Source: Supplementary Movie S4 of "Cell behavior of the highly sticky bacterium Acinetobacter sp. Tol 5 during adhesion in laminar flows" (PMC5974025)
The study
The authors pump suspensions of Acinetobacter sp. Tol 5, a non-pathogenic bacterium carrying the adhesive surface fiber protein AtaA (already known to mediate sticking to surfaces and autoagglutination), through glass flow cells at controlled shear stresses and watch how the cells behave. Cells are resting, in medium without carbon or nitrogen sources, so growth can be ignored.

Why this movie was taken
To follow the cells directly during adhesion. A suspension (OD660 0.2), sonicated beforehand to break up clumps, is flowed through a square glass tube (1 mm internal side) and the bottom inner surface is filmed with a digital microscope. Single panel, no fluorescent marker or stain. Cells are presumably wild type; strain, shear stress and flow direction are not stated for this movie (flow is left to right in the paper's related still images). The label reads 64 × Speed; direct-observation runs lasted 30 min, but there is no clock or scale bar.

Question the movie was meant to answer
In what form are cells carried in the flow and found on the bottom surface, and does this change over time?

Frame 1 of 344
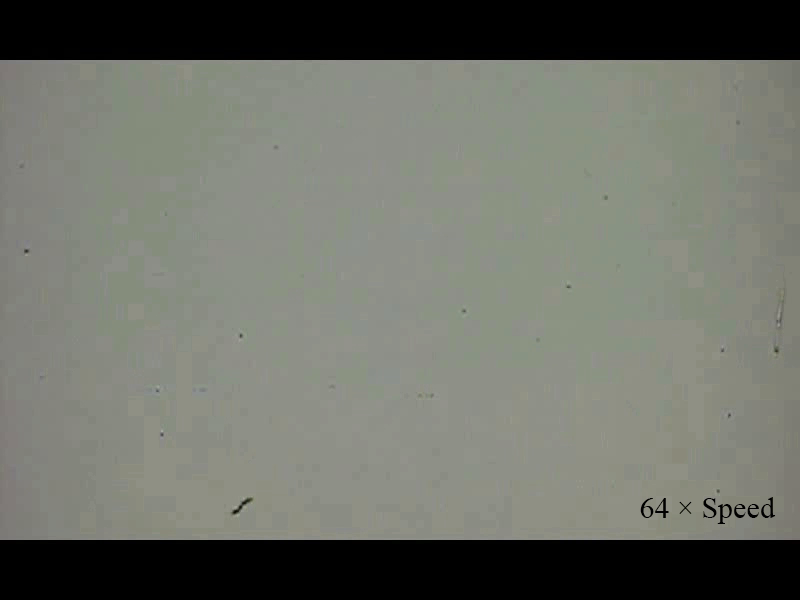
Acinetobacter sp. Tol 5 cells are being carried over a glass wall to which few, if any, have yet attached. From other work, each cell bears AtaA, a long trimeric fiber anchored in the outer membrane that binds abiotic surfaces and also the fibers of neighbouring cells, so one molecule drives both adhesion and clumping. Acinetobacter lacks flagella, so flow, settling and diffusion must bring cells to the wall; a larger clump settles faster and can bind through many fibers at once, but also feels more drag. Flow therefore both delivers cells and pulls on their attachments. Because the cells are resting, any build-up should come from capture and aggregation rather than division.

The experiment asks whether cells arrive singly or as clumps, after sonication has dispersed the starting suspension. Here the bottom is nearly bare, with scattered small, separate specks and no large aggregates, which fits a dispersed suspension. The specks could be single cells, small clusters or particles already on the glass, and without a scale bar I cannot tell. Faint spots lined up in short rows are probably cells in transit, but one frame cannot separate moving from attached cells. The dark curved strand and the streak near one edge are probably not bacterial; if they stay put, they will serve as landmarks.

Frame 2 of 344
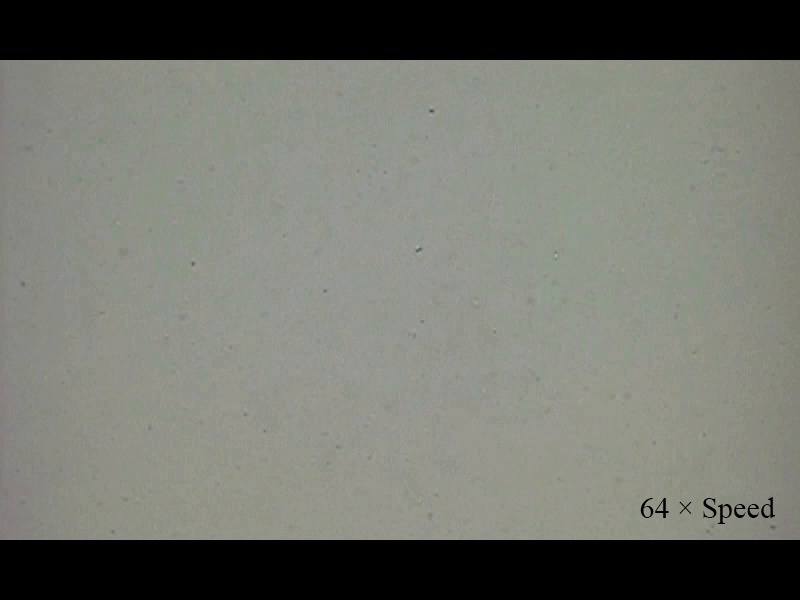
Cells are still passing over the wall rather than building up on it. None of the distinct specks from the first frame can be matched in place, and a new scattered set has appeared, so most of them were probably carried through or only briefly held. AtaA-mediated capture that resists the flow should leave specks fixed from frame to frame, and I see no clear case yet. A shift of the field or focus between the two frames could also break the match.

The specks now include sharp dots and fainter, blurred ones, which probably lie at different heights above the glass. They remain small and separate, apart from one short, slightly elongated body that could be a small cluster, so the suspension still looks dispersed. The larger number of faint specks is not evidence of more cells, because compression in the first frame could have hidden them.

The strand and streak I proposed as landmarks are gone, so they cannot serve that purpose.

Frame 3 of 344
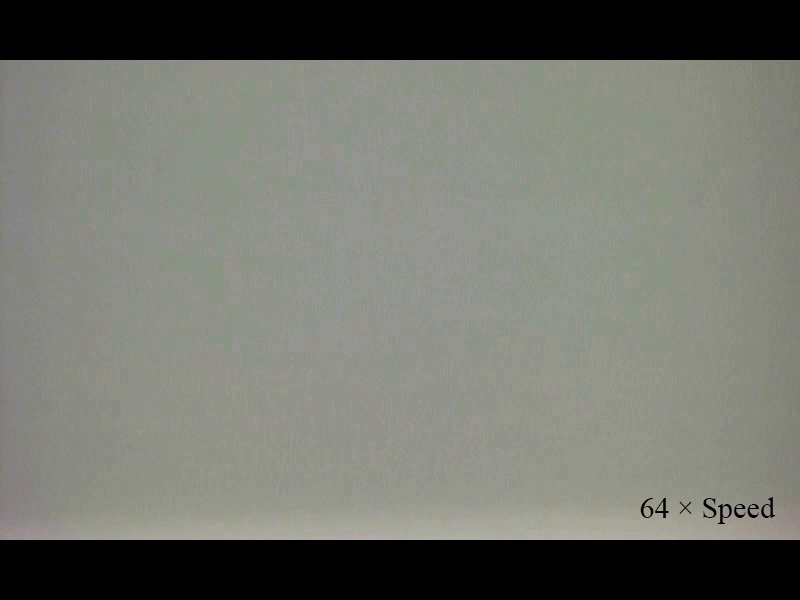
No state of the Tol 5 cells can be read here: every speck, sharp or blurred, has vanished together, and a pale band has appeared along one margin of the field. Flow would have to clear cells at several heights above the glass at once while a suspension is supposedly still arriving, so mass detachment is unlikely. AtaA-held cells would also be expected to let go one by one, at different times, because their attachments differ in strength. More probably the microscope was being refocused or moved, with the band perhaps a tube edge; cell-free liquid passing through is possible but would not explain the band.

This weakens my frame 2 reading: the specks' failure to match between frames may reflect the same adjustment, so it is poor evidence that cells were swept through or only briefly held. Whether capture has begun remains open until the focus and field hold steady.

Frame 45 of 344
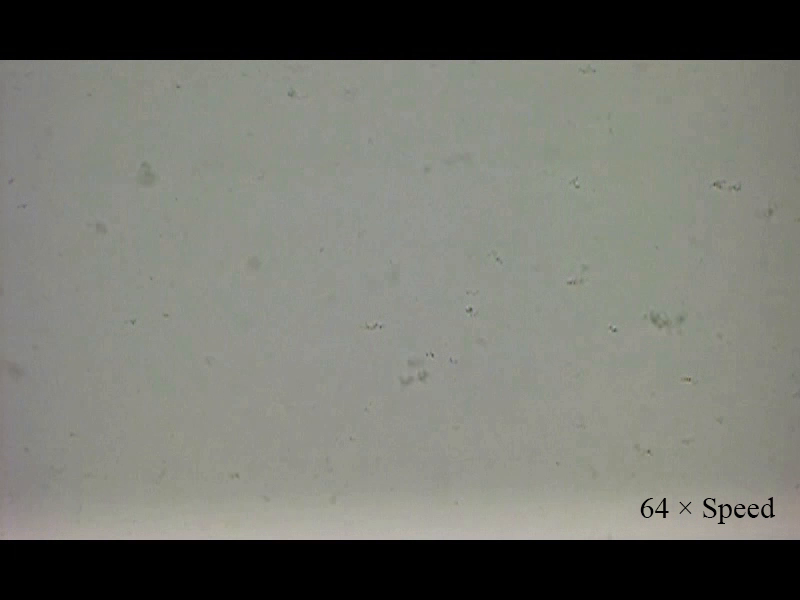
Tol 5 cells have begun to stay on the glass, and they are holding as small clusters as well as compact specks. Several short, multi-part clusters keep their positions relative to one another across the later part of this interval; a slight shift they all share is probably drift of the field. Earlier specks came and went, so this is the first good evidence of attachment that resists flow, presumably through AtaA.

Larger, blurred clumps now appear among them, probably slightly above the focal plane. I cannot follow them from earlier, so they are best read as aggregates in transit or just arriving. Resting cells do not divide, so the shift from dispersed specks to clumps probably reflects AtaA-driven re-aggregation after sonication, although preferential settling of clumps that survived it would look similar. Whether the attached clusters landed whole or gathered cell by cell is not resolved, and most of the wall is still bare.

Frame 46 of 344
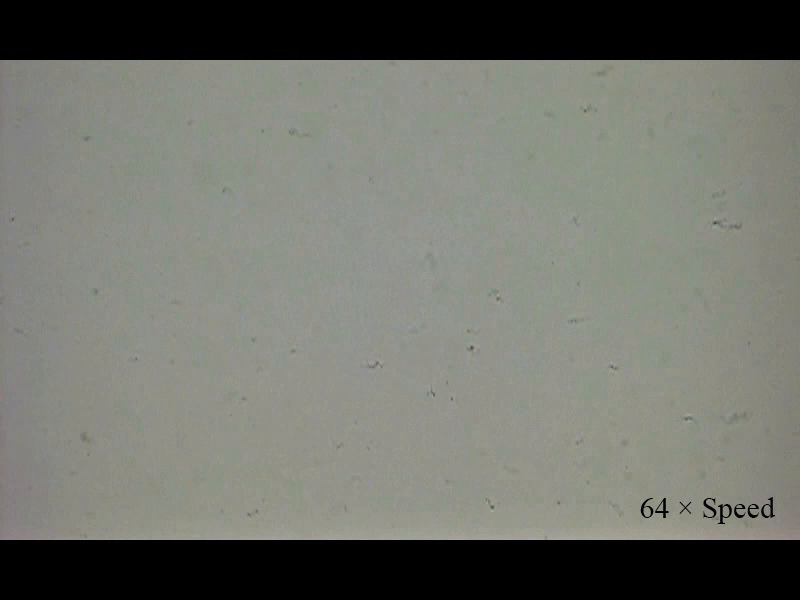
Tol 5 clusters on the glass are holding against flow while larger aggregates travel past above them. About a dozen sharp clusters and specks keep the same spacing from one another although the whole field shifts, which marks them as wall-bound and the shift as movement of the tube or microscope. Their anchor is presumably AtaA.

The large blurred clumps from frame 45 do not share that shift: they are gone from where attached bodies should now lie, and different blurred ones have appeared elsewhere. This supports transit rather than arrival for those clumps, and shows that cells are now carried partly as aggregates. A small focus change could hide some of them, but not readily all while the wall clusters stay sharp.

Some compact bodies near the lower margin, and one beside an attached cluster at the right, have no counterpart before. A single view cannot tell a fresh landing from a clump crossing close to the glass, so they are not evidence that clumps have landed whole or that an attached cluster has changed. Most glass remains bare.

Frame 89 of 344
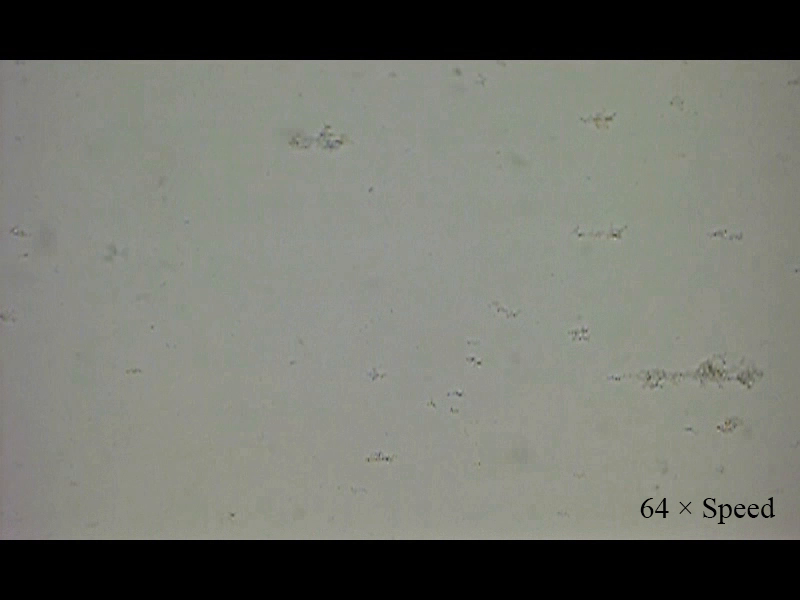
Tol 5 cells are now accumulating on the wall mainly by capturing ready-made aggregates against clusters already attached. Early on, between two closely spaced views, clumps many times larger than their seeds lodge both at upper left and at the right. The upper-left one then barely changes, while the right-hand mass gains two further pieces late, in quick succession, and a small cluster above it also gains a piece. Such jumps are too abrupt for one-by-one cell capture, and resting cells rule out division.

The additions lie to the right of their seeds. If flow runs left to right, as in the paper's stills, passing clumps are probably snagged through AtaA–AtaA contacts and carried to the downstream side; in the paper's slowed companion Movie S1, a clump slides along an attached chain and lodges at its rear. At lower right one such link fails after a few views: the seed stays, while the clump re-anchors a short way downstream.

The suspension itself coarsens. Small passing bodies drop to about half or less of their earlier number, while the area of the largest tenth grows severalfold (blur inflates this somewhat), as re-clumping in the flow would produce. A few small clusters held only briefly, many barely grew, and most glass stays bare.

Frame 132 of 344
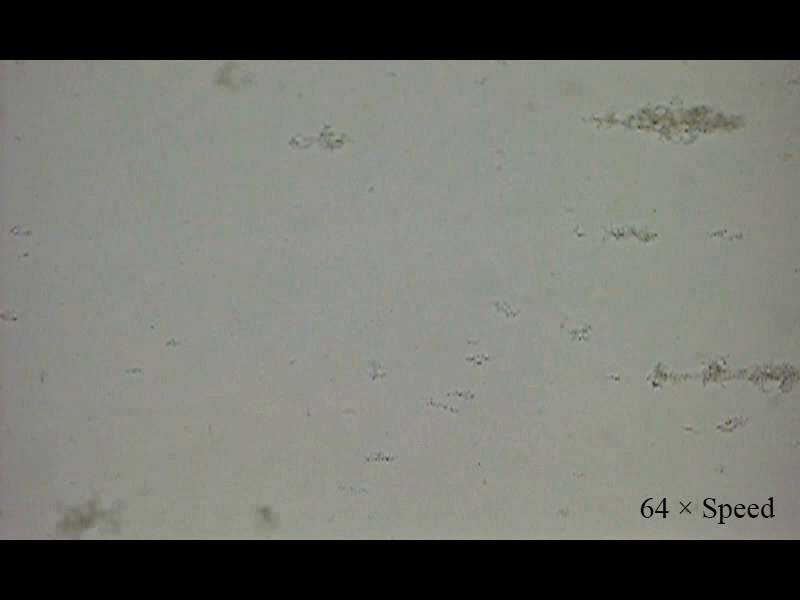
Tol 5 aggregates keep building up on a few attached clusters, while flow stretches and sometimes breaks what is caught. The small cluster at upper right becomes a broad mass: a clump joins almost at once, more material follows over the first half of the interval, growth then nearly stops, and a tail is added late. Its left tip stays put while the mass lengthens to the right, supporting left-to-right flow and downstream capture. The new tail is blurred at first and then sharpens while its neighbours stay in focus, so it probably caught on the aggregate first and then settled toward the glass.

In the row below, a strand gains material, then its thin link parts. The upstream remnant stays, the downstream end of the body does not move, and cells from the broken link gather on the body's upstream side. The lower mass also loses its upstream thread before a large clump joins its far end. Cell–cell AtaA links can therefore probably yield while other contacts hold.

Large aggregates still pass overhead, and most small clusters barely change, so size or protrusion probably favours further capture.

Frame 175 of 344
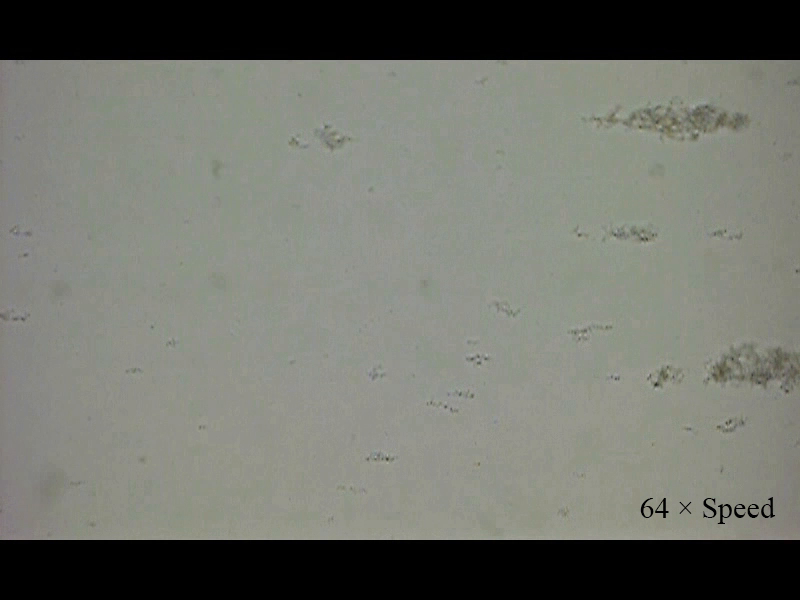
Tol 5 aggregates keep enlarging the attached body at lower right, and its chain of linked nodes is now a broad mass with a detached upstream remnant. Material gathers around the middle and downstream nodes in the first half of the interval, partly blurred and so probably hanging above the glass. Near mid-interval the gap between these two nodes fills over a few views. Only afterward does the thread to the upstream node part, in one step, as the mass changes shape. Little changes afterward. This order suggests that the drag of the added cells broke the thread. The upstream node stays put, so its wall contacts outlast the cell–cell link.

A small cluster just upstream gains a thin downstream tail in the same view in which the thread is gone. A blurred clump crossed it earlier, but the cluster was bare of any tail in the views between, so the tail was more probably left by a later, unseen contact.

The upper mass, already large, barely grows, so size alone does not ensure capture; the paths of passing clumps probably matter too. At upper left, late in the interval, the link between the seed and its captured clump also parts, and both pieces hold.

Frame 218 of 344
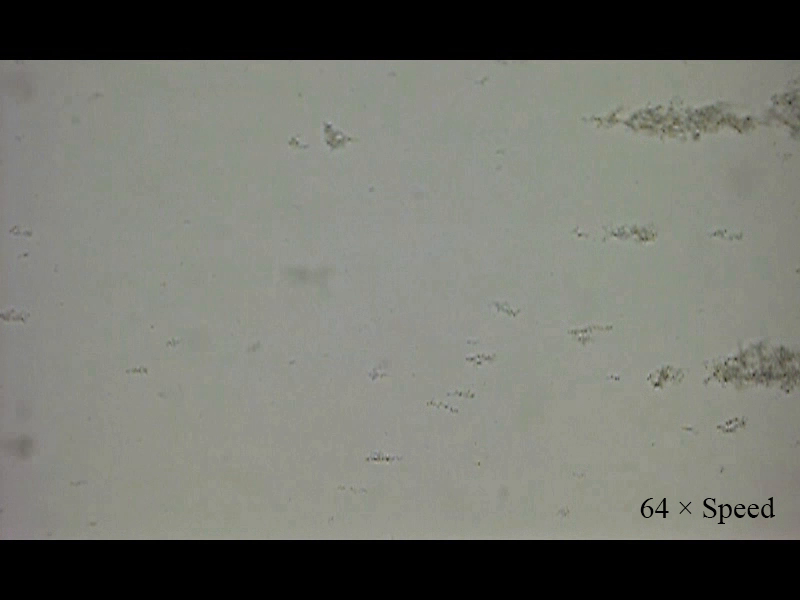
Tol 5 aggregates still join the wall in abrupt steps: early in the interval a large clump lodges just downstream of the upper mass, which had been nearly static. It appears at the field edge with a blurred piece hanging beside it; that piece is soon gone, while the rest holds to the end. A narrow bridge seems to link the two bodies, so the clump was probably caught through AtaA–AtaA contacts at the tail, though it could have its own hold on the glass out of view. The pause in the previous note was therefore temporary, which fits capture by chance encounters.

The lower-right mass gains little but sharpens and tapers upstream, probably as flow presses and draws out its loosely held clumps and more cells reach the glass. At upper left, the captured body slowly loses its soft upstream fringe and becomes narrower and denser through the interval, while its detached seed stays unchanged. Its loose cells were probably folded onto the body by flow, though a few may have been shed.

Blurred aggregates keep passing, and most small clusters hold without growing.

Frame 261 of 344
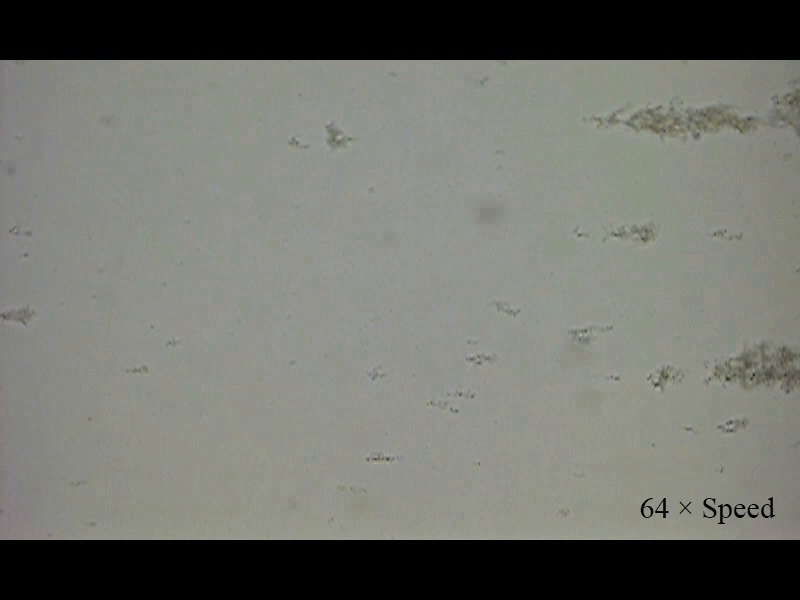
Tol 5 aggregates are still being carried over the wall, but only one clear capture occurs, and it is on a small cluster at the upstream (left) edge rather than on either large mass. That cluster thickens abruptly just before mid-interval and then keeps its new, denser outline, so a small clump probably joined it whole through AtaA–AtaA contacts. Part of it may lie out of view. This weakens my suggestion that size or protrusion favours further capture.

Shortly before the gain is seen, two large, lobed aggregates pass over the field, and neither is found on the glass afterward. Their strong blur suggests they travel well above the wall, where AtaA fibers on attached cells cannot reach them. Height, as well as path, therefore probably limits capture.

The two large masses, the bridge to the downstream clump and nearly all the small clusters hold their places. Existing attachments thus resist this flow, while the bare glass between them gains almost nothing.

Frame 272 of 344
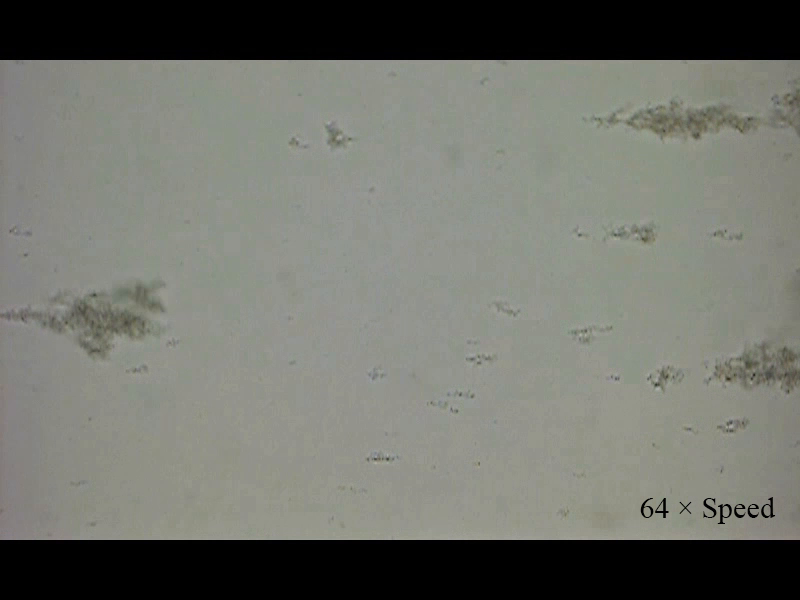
Tol 5 aggregates have turned the small upstream-edge cluster into the third large mass on this wall, again by whole-clump capture. Between two closely spaced views, a clump many times the cluster's size lodges just downstream of it, far too fast for single-cell capture. The clump is partly blurred at first, then sharpens and tapers downstream while its upstream end stays put, so its cells were probably snagged through AtaA–AtaA contacts, then pressed toward the glass and drawn out by flow.

After a short pause, the lower flank bulges, through either new material or rearrangement. At the end, a blurred lobe appears along the upper downstream side, probably a clump caught above the glass; whether it holds is unknown.

These gains in quick succession partly revive the idea that a captured aggregate favours more capture, perhaps because it reaches higher into the flow. Chance could also explain them, as both older masses and nearby small clusters barely change.

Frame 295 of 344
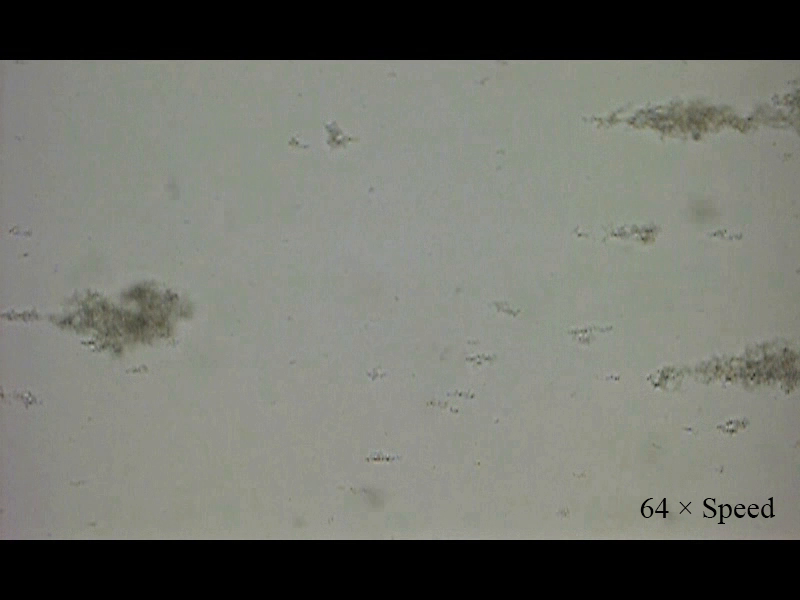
Tol 5 aggregates are now being caught at several attached sites, and flow is straining the newest mass. The lobe left uncertain in the last note held: the gap between it and the left mass fills almost at once, and the lobe sharpens, so its cells probably formed AtaA–AtaA contacts and sank toward the glass. Later the mass becomes denser and blurred along its downstream side, its body edges downstream and its upstream neck thins while the upstream end stays put. Added drag is probably stretching the links between cells.

Late in the interval, the gap upstream of the lower-right mass fills abruptly, joining it to the cluster that stood apart. A passing clump probably lodged between them, so capture is not limited to downstream tails. The bridge behind the upper mass thickens a little earlier and stays thicker.

In the same view as the gap filling, a small clump lodges at the upstream edge, just downstream of a dark seed that had come into view at the field edge a few views before. This is again capture beside attached cells, not a landing on bare glass. Most other small clusters remain unchanged.

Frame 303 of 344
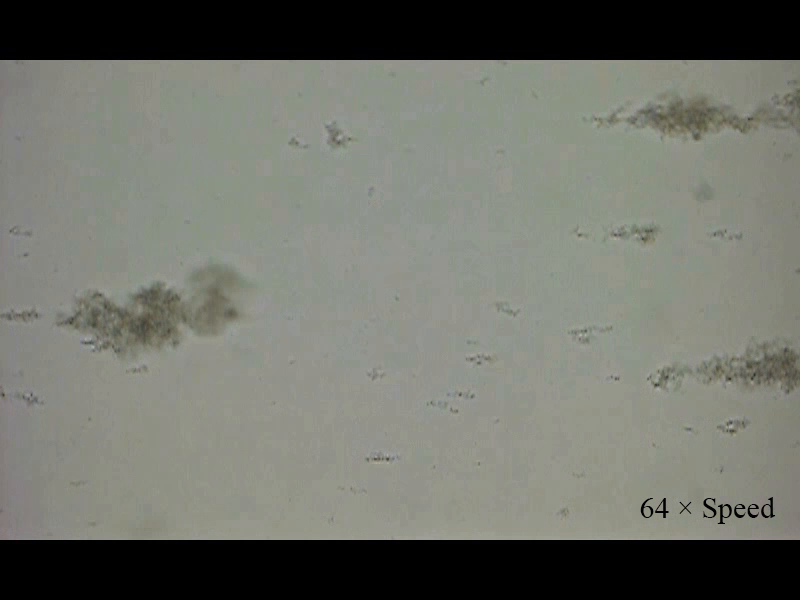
Tol 5 aggregates are now building the left mass outward from its downstream tip, one clump hanging from another, just after flow has parted its upstream link. At the start, the thinned neck opens into a clear gap; the small upstream foothold stays where it was and so does the main body, which must now be held by its own contacts with the glass. A blurred clump then appears at the body's downstream tip between two closely spaced views and stays, leaning farther downstream. By the end a second blurred lobe sits above it, too new to call captured. The sharp body and soft tip suggest that the new cells hang above the glass, held mainly by AtaA–AtaA contacts with cells already caught. The downstream part that was blurred in the last note has sharpened, so earlier arrivals have probably settled toward the wall.

This run of captures supports the idea that a raised aggregate favours further capture, though chance is not excluded.

A blurred clump appears just upstream of the upper mass, and in the next view that mass is thicker and denser along its top, by about a fifth. The clump probably lodged there, although I cannot follow it in. The lower-right mass and nearly all small clusters hold unchanged.

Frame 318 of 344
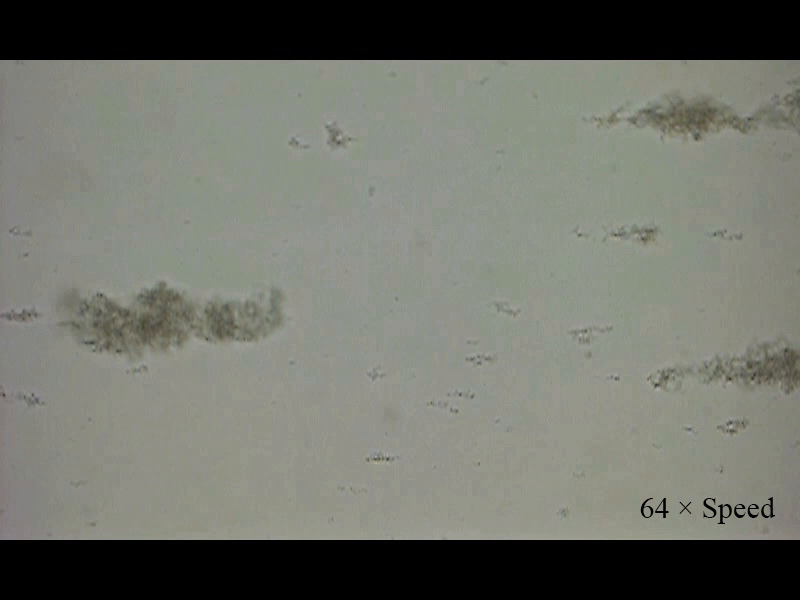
Tol 5 cells in the newest clumps on the left mass are being drawn into a flatter downstream tail. The raised lobe that I could not call captured did hold: within the first third of the interval it swings downstream and comes into focus, leaving a longer tail with an upturned tip. The tail then sharpens slowly and stays put. Flow probably bent the loosely hung cells over and pressed them toward the glass, while AtaA–AtaA contacts kept them linked; whether the tail now has its own wall contacts is unknown. A narrow waist separates it from the older body, probably the most strained link. A small blurred patch just downstream soon after the swing could be a shed fragment or a passing clump.

Blurred clumps appear twice at the upstream tip. The first leaves no clear gain. After the second, the lower upstream flank is fuller by about a fifth for the rest of the interval, so part of that clump probably slid along the body and lodged there. A third is at the tip at the end, its fate unknown. Both right-hand masses and nearly all small clusters hold unchanged.

